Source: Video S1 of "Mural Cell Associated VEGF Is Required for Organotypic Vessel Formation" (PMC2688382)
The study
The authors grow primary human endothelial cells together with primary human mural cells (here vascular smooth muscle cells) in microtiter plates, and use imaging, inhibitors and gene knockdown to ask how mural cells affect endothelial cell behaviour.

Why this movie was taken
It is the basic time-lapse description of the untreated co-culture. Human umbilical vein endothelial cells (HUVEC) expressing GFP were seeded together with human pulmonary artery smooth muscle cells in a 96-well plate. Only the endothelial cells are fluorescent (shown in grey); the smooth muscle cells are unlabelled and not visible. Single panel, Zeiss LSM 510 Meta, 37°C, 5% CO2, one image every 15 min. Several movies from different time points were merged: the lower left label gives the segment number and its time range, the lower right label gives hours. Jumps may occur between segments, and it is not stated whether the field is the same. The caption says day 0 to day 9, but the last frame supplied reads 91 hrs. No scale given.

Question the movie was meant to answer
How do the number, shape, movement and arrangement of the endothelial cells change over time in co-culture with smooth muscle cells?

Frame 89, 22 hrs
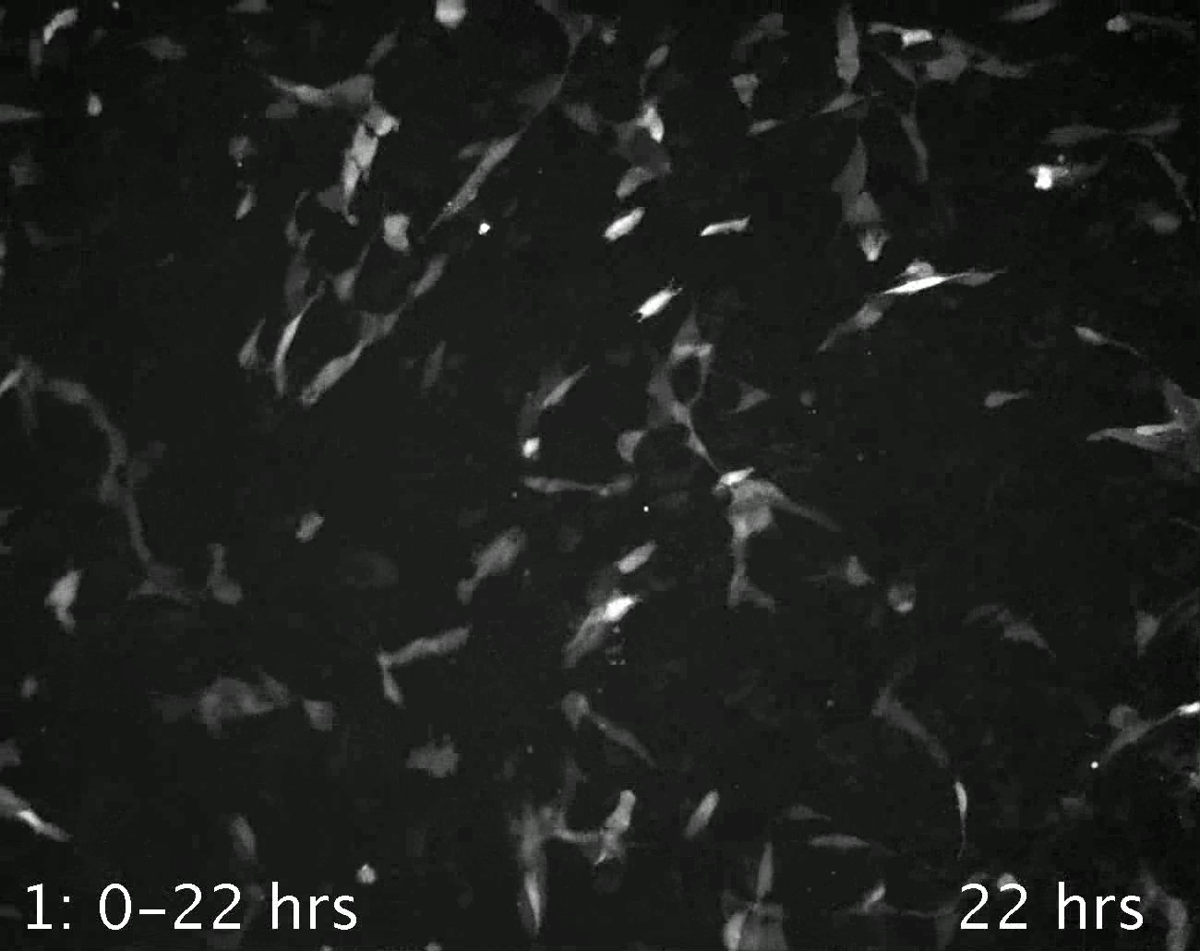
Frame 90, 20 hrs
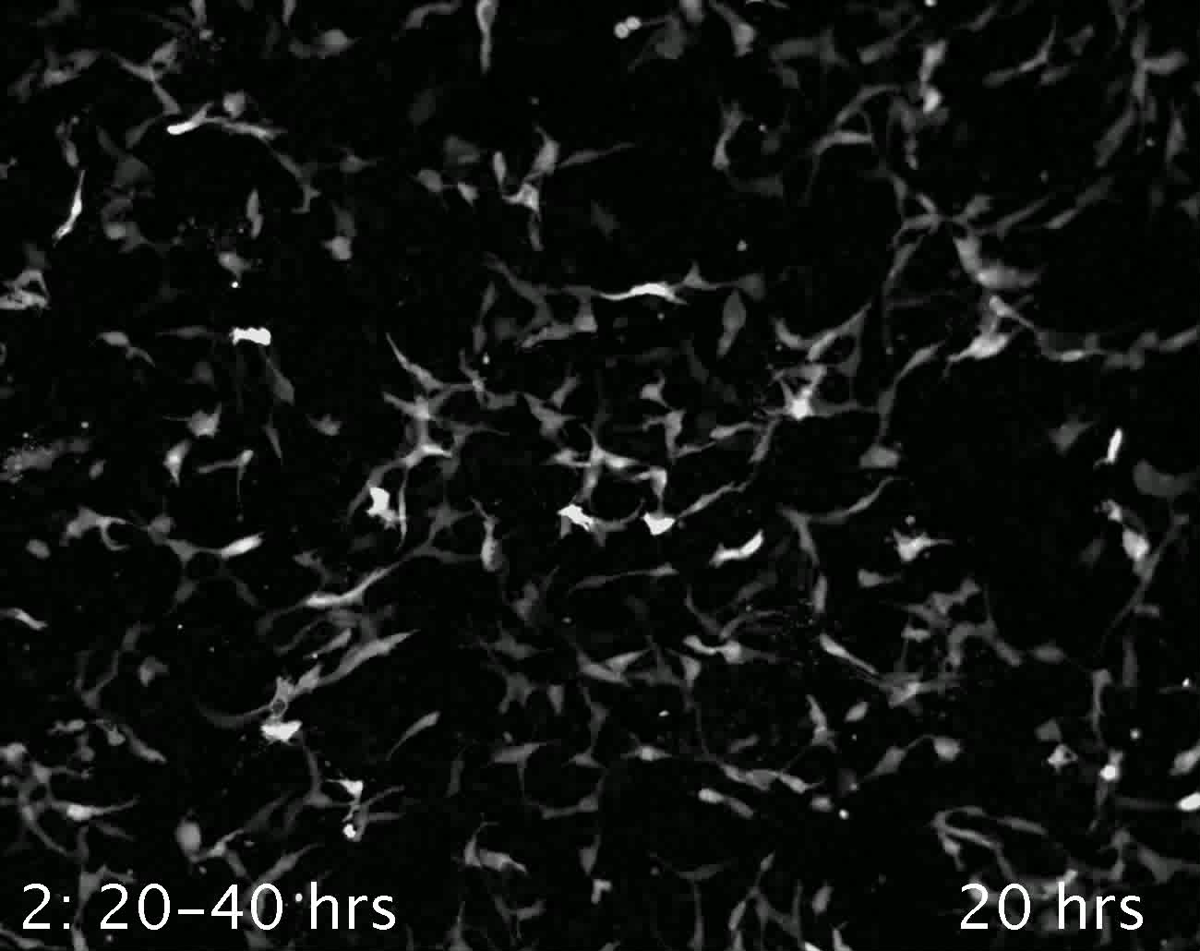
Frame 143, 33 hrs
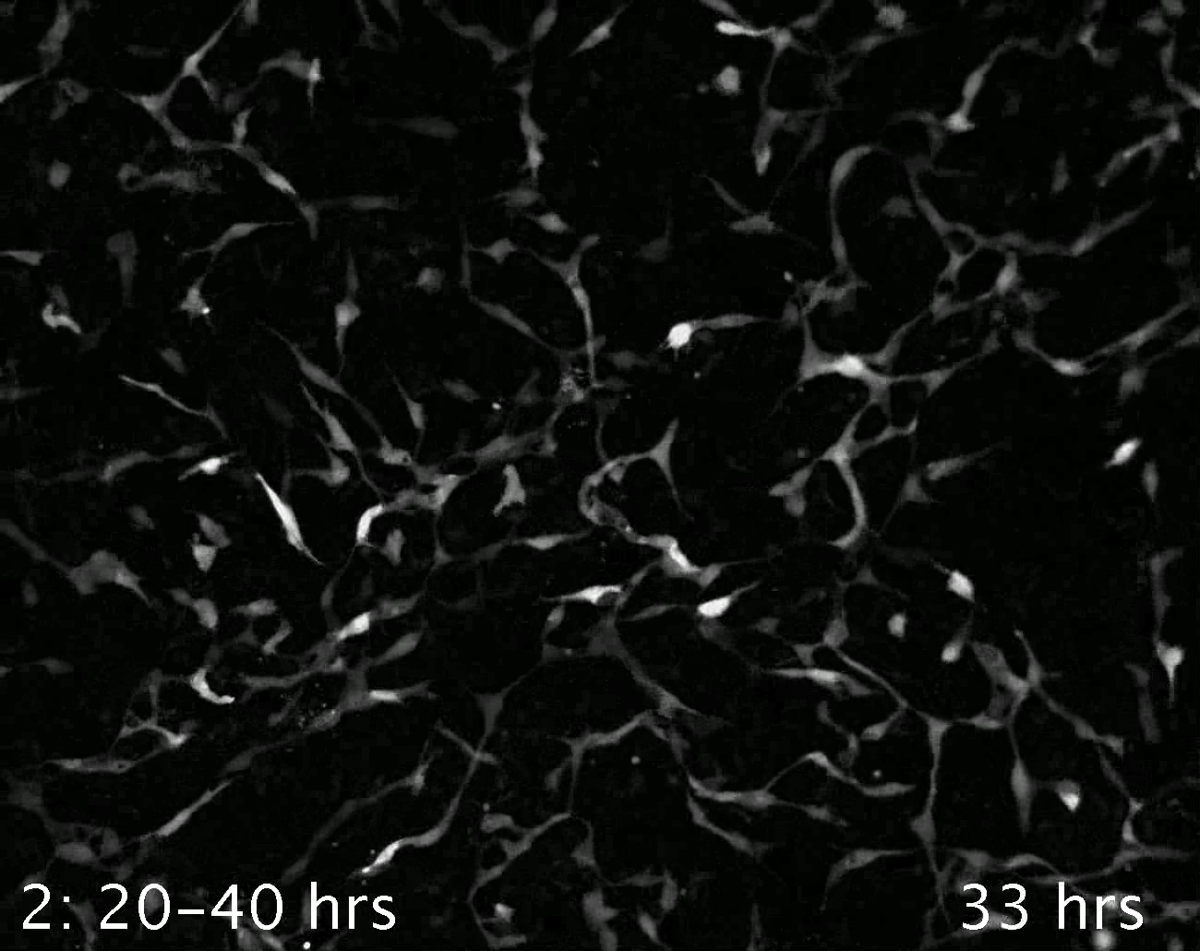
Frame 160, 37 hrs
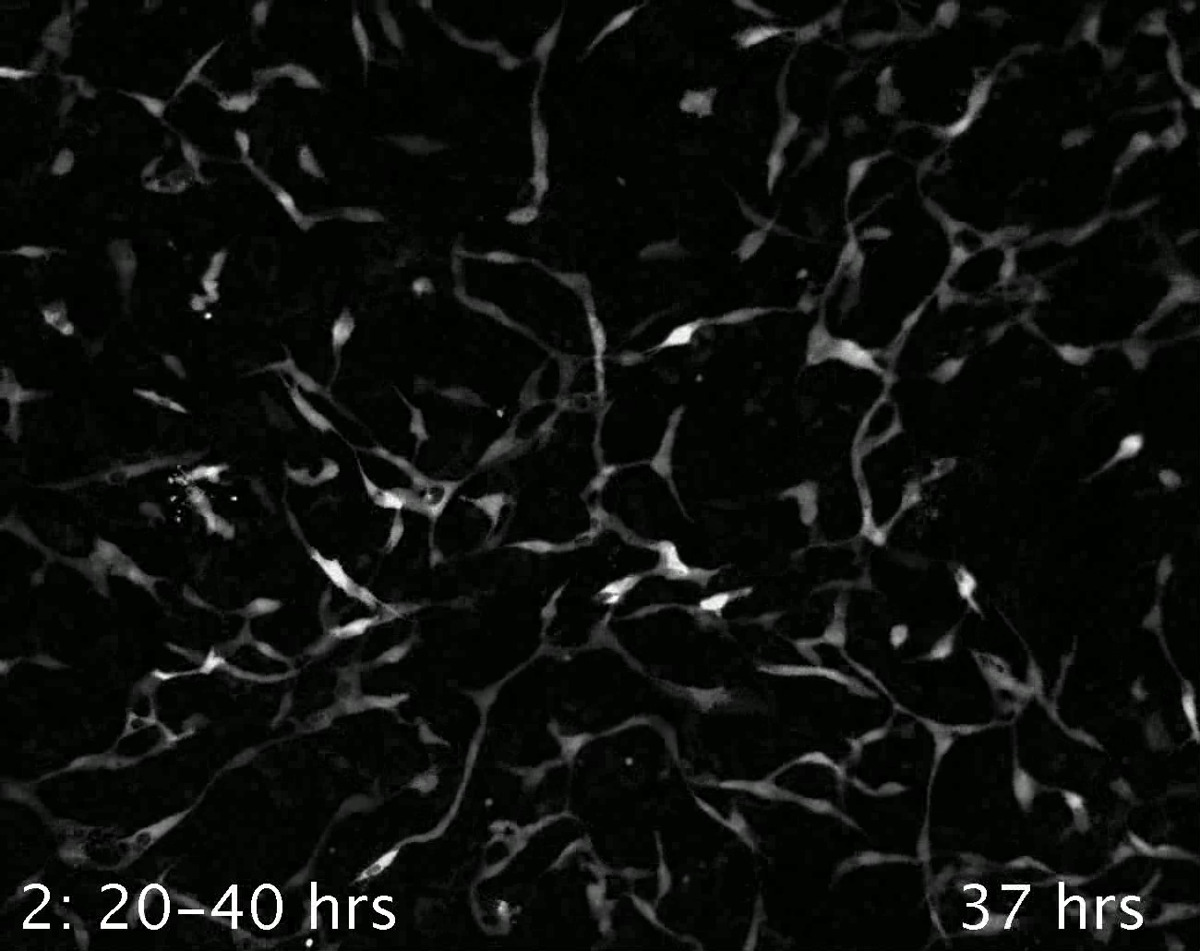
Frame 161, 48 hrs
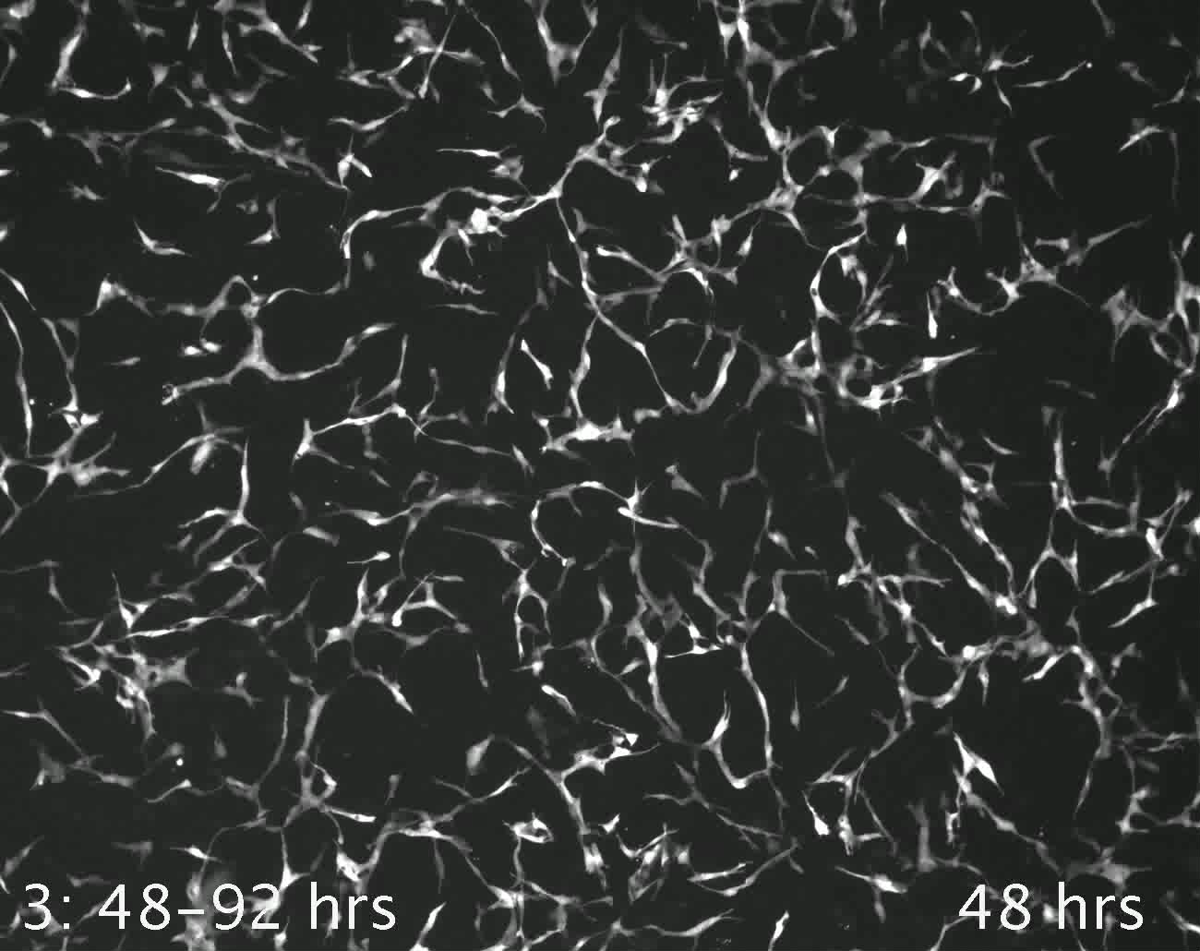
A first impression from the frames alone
Small round holes in the central cords lie at or beside sites where cells had fragmented. Seen: speckled cell bodies appear at two sites inside the central cluster, with the cord curving around the first by 33 h. By 36-37 h small round dark spaces bordered by living cells lie at or close to the same sites. The notes report the deaths and the holes separately and read the holes as vacuoles or gaps. Inference: neighbours may bridge around a dying cell and keep the vacated space open, so death could create small loops, not just remove links. This differs from intracellular vacuoles as a lumen source. The left node also has a hole with no fragmentation noticed before it, so death cannot explain every hole, and two sites could coincide by chance.

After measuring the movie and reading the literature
Hole opens where neighbours covered a dead cell
At one well-seen site, and less clearly at a second, the place where a vessel-lining cell broke up was covered again by living neighbours before a small round hole opened there, so the hole is not a space left by the dead cell; whether it holds swallowed debris was not tested.

The first reader saw small round holes where two endothelial cells had broken up, and proposed that neighbours bridge a dying cell and keep its space open as a loop. The deaths and later holes are real at both places. The proposed order of events is not supported, and a general link between death and holes is not shown.

The count first. Of seven fragmentation events scored by eye in the second recording, two were followed by a detected hole, and these are the two the first reader had picked. Against random positions on cells that is not significant: P=0.07 within 10 px, 0.19 within 15 px, 0.40 within 25 px. The left node gains a hole with no visible death, and isolated cells in the inhibitor movie carry holes with no break-up beside them. Faint holes can be missed, so the negatives are weak too.

What remains is the sequence at the best-seen site. A cell between two dark gaps bursts at frame 130. The gaps were already there from frames 114-118, so death did not make them. By frames 138-140 the spot is covered by smooth GFP (minimum 46, against a background of about 3). Dark spots then appear within that GFP from frames 142-144, become one round hole by about 148-150, and shrink from 134 px to 27 px by frame 158. The interior stays above background. A space held open by bridging should stay dark throughout. The second site follows a similar order in dim cells, and the recording ends as its holes appear.

I think the site 1 hole is a vacuole in the covering cells, and about as likely as not that it holds debris. That it lies inside one cell, contains debris or was caused by the death is untested: one colour, no membrane label, no z-stack, no death marker. Ordinary vacuolation near a death by chance is a serious rival (about 0.35).

All six figures of the paper were opened; none shows this. The text says no endothelial apoptosis is observable in Video S1, yet cells fragment there and in Video S2; fragmentation looks like apoptosis but was not tested. The nearest known result is that HUVEC engulf added dead HUVEC (PMC6695441). What is left as new is a timed sequence, clear at one site. Mixed red and green endothelial cells, which the authors already use (Figure 1B), with a lysosome dye would settle it.

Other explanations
1. Neighbours bridge the corpse and keep the vacated space open (first reader). About 0.07. For: position at site 1. Against: the spot was refilled before the hole opened at site 1, less clearly at site 2; the site 1 hole shrinks; the real gaps there predate the death.

2. Ordinary or stress vacuolation, near a death by coincidence. About 0.35. For: 2 of 7 is compatible with chance; holes without a visible death at the left node and in S3. Against: tight sequence and position at site 1.

3. Remodelling of pre-existing gaps between cells. About 0.5 for the elongated companion hole at site 1, about 0.08 for the round hole.

4. Compression or projection artefact. About 0.05. Frames 120 and 150 are blurred by the codec, but the site 1 hole is seen on both sides of frame 150. A non-fluorescent body above or below the cell is not excluded.

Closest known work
Nearest: PMC6695441 (passages opened). Cell-in-cell structures in 5.1% of HUVEC given dead HUVEC against 0.3% in the control. Same: HUVEC taking up dead HUVEC. Differs: heat-killed cells were added, no network, no vacuole time course. Left as new: only a timed sequence (fragmentation, refill, later shrinking hole), clear at one site in one spontaneous co-culture, with engulfment itself inferred.

PMC5712531 (passages opened): review listing endothelial cells as non-professional phagocytes.

PMC8038986 (passages opened): review of cell death in vessel formation; pruning and macrophage clearance. The passages returned do not describe a loop or vacuole made by a neighbour's death.

PMC5598984 and PMC7307772 (abstracts only): intracellular vacuoles in endothelial lumen formation; not linked to a dying neighbour.

PMC2688382 (source, opened): says no apoptosis was observed.

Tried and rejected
Loop round a vacated space: not supported, since GFP covers the site 1 spot at frames 138-140 before the hole, and gaps existed at frames 114-129. Deaths in general followed by holes: not shown, 2 of 7 with P=0.07, 0.19 and 0.40 at 10, 15 and 25 px. Drift or repeated frames as the cause: rejected. The automatic speckle detector also flagged bright moving cells, so the seven events were picked by eye and are not a complete census. Both hole detectors miss some visible dark spaces: the site 1 gaps at frames 118-126 and a faint hole in a mobile cell that had touched debris (frames 105-112); the gaps were recovered by unfiltered thresholds.

